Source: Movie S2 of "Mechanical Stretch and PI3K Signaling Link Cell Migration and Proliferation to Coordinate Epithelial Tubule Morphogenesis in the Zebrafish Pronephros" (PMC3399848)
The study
The authors film the pronephros (embryonic kidney) of living, anaesthetised zebrafish embryos and larvae, and ask how epithelial cell migration, cell proliferation, cell stretch and luminal fluid flow relate to one another as the tubule takes shape. They use transgenic lines, surgical obstruction, drugs, mutants and a computer model.

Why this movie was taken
Besides blocking the kidney surgically, the authors examined existing mutants to study the tubule in an otherwise uninjured kidney. This fish is homozygous for mindbomb, a Notch pathway mutation. Tg(atp1a1a.4:GFP) marks the kidney epithelium (shown in grey); multiciliated cells in the tubule are not fluorescent, so they can appear as dark gaps. Single panel, head to the left. Each frame is a flattened confocal z-stack, 30 min apart, between about 2.5 and 3 days post fertilisation. The caption gives 29 frames; the file has 28. No clock or scale bar is visible in the first and last frames.

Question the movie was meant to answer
How do the pronephric epithelial cells behave over time in a mindbomb mutant, and do they change position along the tubule?

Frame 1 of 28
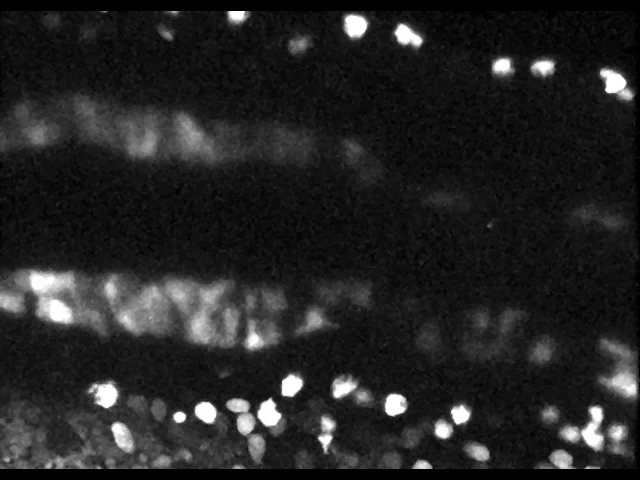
The pronephros is a pair of epithelial tubes that carry filtrate from a glomerulus near the head back to the cloaca. Transporting cells recover ions using Na,K-ATPase (atp1a1a.4 encodes one of its subunits), while multiciliated cells drive the fluid along. In wild-type embryos, other work shows the epithelium migrating collectively toward the head, against the direction of flow, and crowding and folding proximally. Mindbomb is a ubiquitin ligase that Notch ligands need in order to signal. Without it, lateral inhibition fails and too many tubule cells become multiciliated, at the expense of transporting cells. The movie asks whether the remaining labelled cells still change position in a tubule that has not been cut or blocked.

At about 2.5 days, two GFP-positive tracts run along the body axis, probably the left and right tubules, the fainter one perhaps deeper. In the brighter tract, labelled cells form a nearly continuous but uneven epithelium toward the head, then thin into isolated cells and clusters tailward. The dark gaps fit unlabelled multiciliated cells, although weak expression or depth could also produce them. The bright, rounded cells outside the tubules are probably skin ionocytes, which also express this pump. A single frame cannot show migration, so these cell positions are the baseline.

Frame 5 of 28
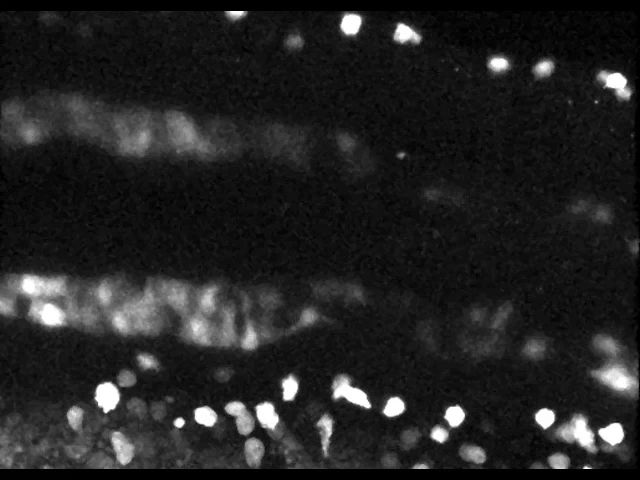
The labelled tubule cells shift slightly headward over about two hours, keeping their order and much of their spacing, which fits slow collective movement rather than cells pushing past one another. The bright pair at the head end, the isolated tailward cells and the fainter tract all move the same way by a fraction of a cell length. Nearby surface cells move less on average, though some also shift headward, so growth or drift of the fish may account for part of this.

At the tailward edge of the dense stretch, one cell is tapered from the start, with thin processes both headward and tailward. Its headward process lengthens until, by the last hour, it meets the faint tailward end of its neighbour and a thin labelled strand joins the two; the tailward process fades and then returns. The cell is probably keeping or making contact around unlabelled, probably multiciliated cells, as the distance between the cell bodies barely changes.

Below the tubule, several surface cells appear and brighten in place, probably new ionocytes switching on the transgene. In other work, reduced Notch signalling yields excess ionocytes, but this movie has no wild-type comparison.

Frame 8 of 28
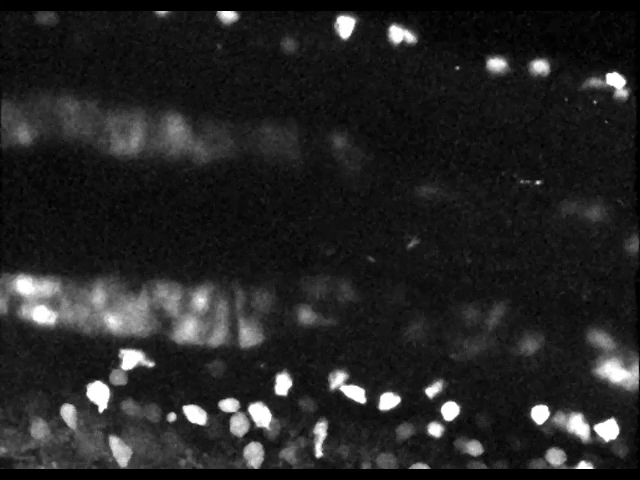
The labelled cells keep their order along the tubule, with no clear net migration. Most shift headward by a fraction of a cell length, but surface cells now move about as far, so whole-fish growth or drift could explain most of it. This weakens the earlier reading of collective migration.

The clearer change is in cell shape at the tailward edge of the dense stretch. The strand joining the tapered cell to its headward neighbour disappears within the first half hour, leaving a dark gap between them. The tapered cell then points the other way, with a tailward process that reaches about the length of its body. The neighbour's dim tailward part is lost from view as it broadens into a blockier form. The two cell bodies stay the same distance apart, so the link probably retracted or thinned below detection as contacts rearranged, rather than being pulled apart by diverging cells. A narrow dark slit on the neighbour's headward side persists, perhaps an unlabelled multiciliated cell squeezed between them.

Below the tubule, one probable ionocyte brightens sharply and becomes angular, and another appears farther tailward, consistent with continuing ionocyte differentiation.

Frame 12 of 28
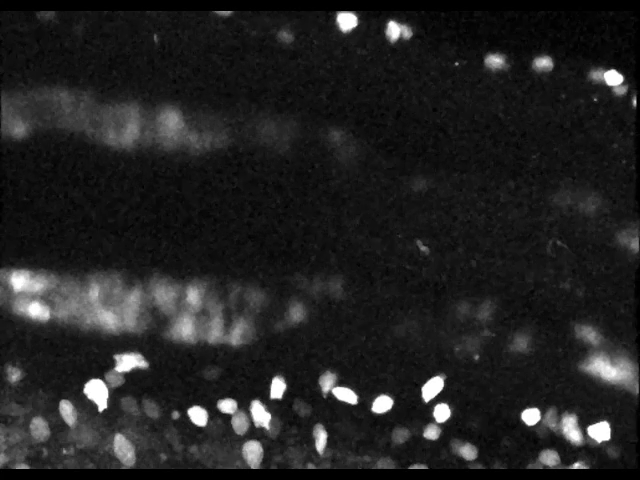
The tubule epithelium is remodelling at the tailward edge of its dense stretch, and the cells keep their order. The isolated tapered cell shortens its tailward extension over the first hour, rounds up, then extends a faint process headward along the lower side of the tubule. Its headward neighbour spreads a foot tailward, then withdraws it as that process appears, and the dark slit on the neighbour's other side becomes indistinct. The two cells are probably exchanging contacts around unlabelled multiciliated cells, though weak signal could hide thin connections.

The labelled cells also advance headward, and over most of the tubule they move farther than the skin. The dense stretch shifts by about a quarter of a cell while most skin cells beneath it hardly move. The isolated cell and the tailward cluster shift by up to about half a cell, only modestly more than the skin near them. This allows some migration of the tubule's own, but the tailward skin moves more than the headward skin and both tubules shift sideways too, so growth and tilting probably add to it.

Below the tubule, one probable ionocyte enlarges and elongates, mainly during the first hour, as others hold their shape. This probably reflects maturation or spreading within the skin.

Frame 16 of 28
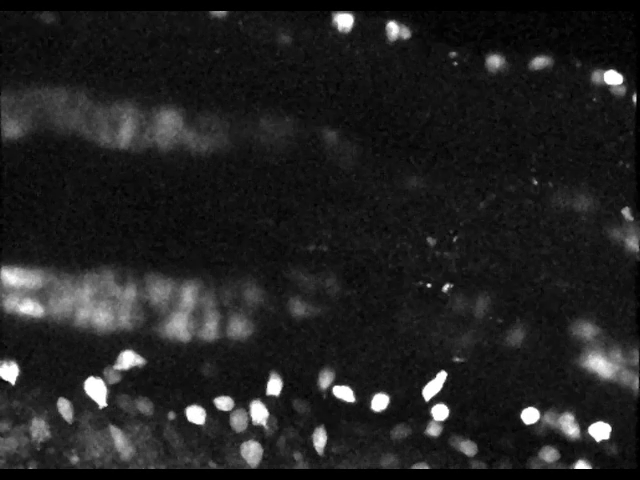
The tubule epithelium keeps its cell order and moves headward clearly farther than the skin, with shape changes again concentrated at the tailward edge of the dense stretch. Most of the dense stretch advances by about a quarter of a cell over two hours, and the head-end pair by about a third, while the skin cells barely move. The fainter tract and the tailward cluster advance less, but still more than the skin. This is the clearest sign so far of slow migration in the mutant, although growth of the deep tissue or slight tilting of the fish could contribute.

The last cell of the dense stretch hardly advances and rounds up as its headward neighbours move on, so the dense stretch lengthens a little and the dark slit between them reopens. The isolated cell behind it has lost its headward process and, by the final hour, stretches tailward instead, its body slipping slightly that way. Its earlier headward process was therefore transient, not the start of directed advance. Both cells are probably swapping contacts around unlabelled multiciliated cells.

In the skin near the head, a dim probable ionocyte brightens steadily, consistent with pump-reporter expression rising as it matures; another farther tailward lengthens into a tapered shape.

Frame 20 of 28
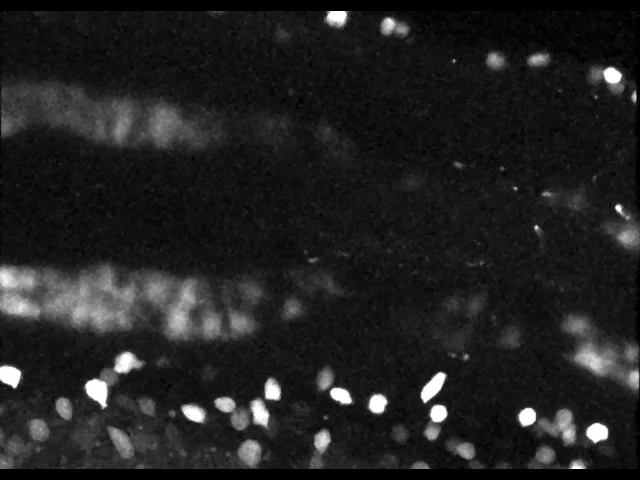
The tubule epithelium is now moving unevenly along its length, some parts advancing while the back of the dense stretch stalls. Over two hours the isolated cell, the tailward labelled cluster and the head-end pair shift headward by roughly a quarter to a third of a cell length, while most nearby skin cells move clearly less. Such local differences still fit some migration of the tubule's own, but the dense stretch as a whole advances less than in the previous two hours, and tilting or uneven growth cannot be excluded.

The back of the dense stretch does not advance. Its last cell spreads tailward during the first hour, then partly draws back, and stays beside its neighbour across the same narrow slit. With the head-end pair still moving on, the dense stretch is being drawn out lengthwise. The isolated cell withdraws its tailward process early and moves up behind it, mostly in the last hour, so the gap shortens without any change of order. Unlabelled, probably multiciliated cells in the gap may be compacting or moving along with it.

In the tailward skin, a clump of probable ionocytes resolves into distinct cells, probably by rearrangement; no division is visible.

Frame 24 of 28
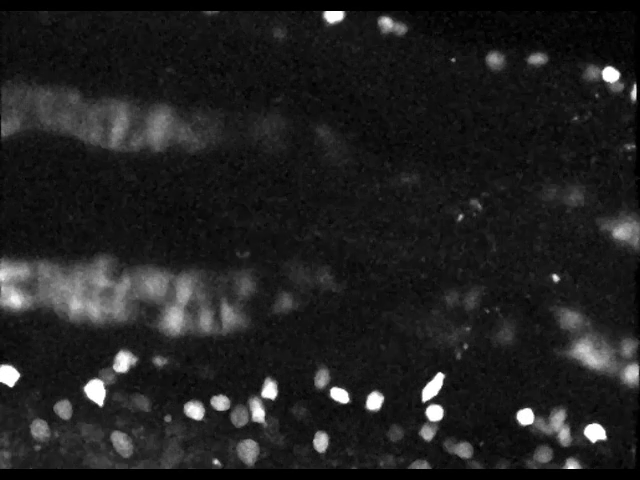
The tubule epithelium again creeps headward as an ordered sheet. The back of the dense stretch, which lagged earlier, now joins in: its last cell advances mostly in the first hour and the isolated cell behind it nearly keeps pace, so their gap barely changes. Both move farther than most skin cells. However, the brighter tubule also shifts sideways, toward the fainter one, far more than the skin does. Migration along the tube would not produce that, so tilting or deep-tissue movement probably contributes to the headward shift as well.

The last cell becomes taller and tapered while its headward neighbour narrows, with the dark slit between them persisting. Farther headward, a dark notch in the lower side of the dense stretch deepens. The labelled cells are probably rearranging around unlabelled, likely multiciliated, cells.

In the skin near the head, a faint spot brightens gradually, probably another ionocyte raising pump-reporter expression, while an elongated cell nearby shortens and rounds.

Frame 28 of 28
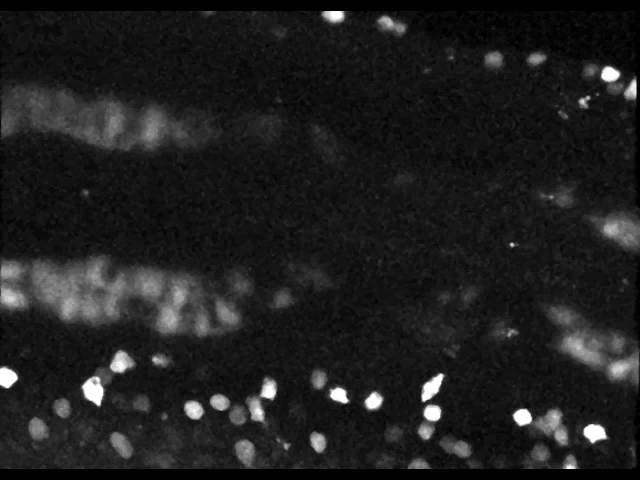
The tubule epithelium keeps creeping headward in order. Labelled cells of both tubules, most clearly the brightest tailward segment and the fainter tract, move farther than nearby skin cells, which barely shift. Little sideways shift of the dense stretch accompanies this, so the case for slow migration in the mutant strengthens again, although deep-tissue growth or tilting remains possible. Across the movie the advance looks slow and orderly, with no labelled cell seen overtaking another.

Within the dense stretch, the narrow dark slit behind the head-end pair was already present and travels headward with its neighbours, with no clear widening. It looks somewhat darker on the fainter cell's side, while that cell also dims. The dark notch farther tailward persists. The last cell tilts and rounds away from its headward neighbour, leaving a thin strand along the tubule's lower edge. These gaps keep their place between the labelled cells, as expected if unlabelled, probably multiciliated cells occupy them and move along with the sheet.

In the skin, one bright probable ionocyte shows a small dim spot, then bulges, then shows a clearer round dark inclusion in the final hour, at its border with a dimmer cell. This may be a vacuole or the edge of an overlapping neighbour.

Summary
The pronephric tubule is an epithelial pipe in which transporting cells recover ions and multiciliated cells drive the fluid. In mindbomb mutants, failed Notch signalling shifts cells toward the multiciliated fate, more than doubling these cells in other work (PMC1781496). This probably explains why atp1a1a.4:GFP-positive cells are sparse and gapped along much of the tubule, although depth also dims them.

Over 13.5 h the labelled cells crept headward without any seen to change order. In the first two hours they moved somewhat farther than the skin, and in the next 1.5 h hardly farther. From 3.5 h onward they outpaced most of the skin, most clearly in the dense stretch from 5.5 to 7.5 h and in both tubules during the last two hours. The back of the dense stretch stalled between 5.5 and 9.5 h while the head-end pair moved on, so the stretch lengthened; it joined in by 11.5 h. Sideways movement around then pointed to some tilting.

At the tailward edge of the dense stretch, a labelled strand briefly joined the isolated cell to its neighbour and was lost; cells extended and withdrew processes, rounded up, and opened and closed slits, probably around unlabelled multiciliated cells. Probable skin ionocytes meanwhile appeared, brightened and changed shape, mostly in place.

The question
The movie answers partly. Labelled tubule cells do change position: between frames 1 and 28 they advance headward by roughly one to two cell widths, most in the brightest tailward segment, while most skin cells move by about half a cell or slightly more. They keep their order and show no sustained reversal, so this looks like slow collective migration continuing in an uncut tubule. Frames 12 to 16 and 24 to 28 support it best; frames 5 to 8 are ambiguous.

Growth, drift and tilting contribute an unknown share, since the brighter tubule also shifts sideways more than the skin. In the paper's Movie S1, the same reporter line with no stated mutation, at the same age, shows labelled cells of the distal-most tubule travelling several cell widths headward in 11 h. The mutant therefore looks slower, but a different segment was filmed, so the movie cannot show whether the mutation alters migration. It does not measure fluid flow.

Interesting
1. The brightest tailward segment advances farther than the isolated cell, shortening the sparse region by about one cell width between frames 1 and 28, while the dense stretch lengthens by somewhat less than a cell as its head-end pair outpaces its last cell. Unlabelled cells might be compacting in one place and stretching in the other, or the deep tissue tilting. Confidence is moderate for the length changes and low for their cause. A membrane marker plus somite landmarks in three dimensions would separate these.

2. The isolated cell sends processes first one way and then the other (frames 1 to 20), at one point meeting its neighbour, yet still ends up headward. Its processes may probe or remake contacts while neighbours carry it along. Confidence is moderate that the processes are real and low on their role. Mosaic membrane and actin labelling at minute intervals, with Rac inhibition in single cells, would test this.

3. Probable ionocytes continue to appear, and one develops a dark inclusion by frame 28. The first may reflect ongoing differentiation under reduced Notch signalling, since mindbomb mutants form about twice as many ionocyte progenitors (PMC1810426); the second, a vacuole or an overlapping neighbour. Confidence is moderate for differentiation and low for the inclusion. Counts against wild-type siblings, ionocyte markers and membrane or lysosome dyes would help.

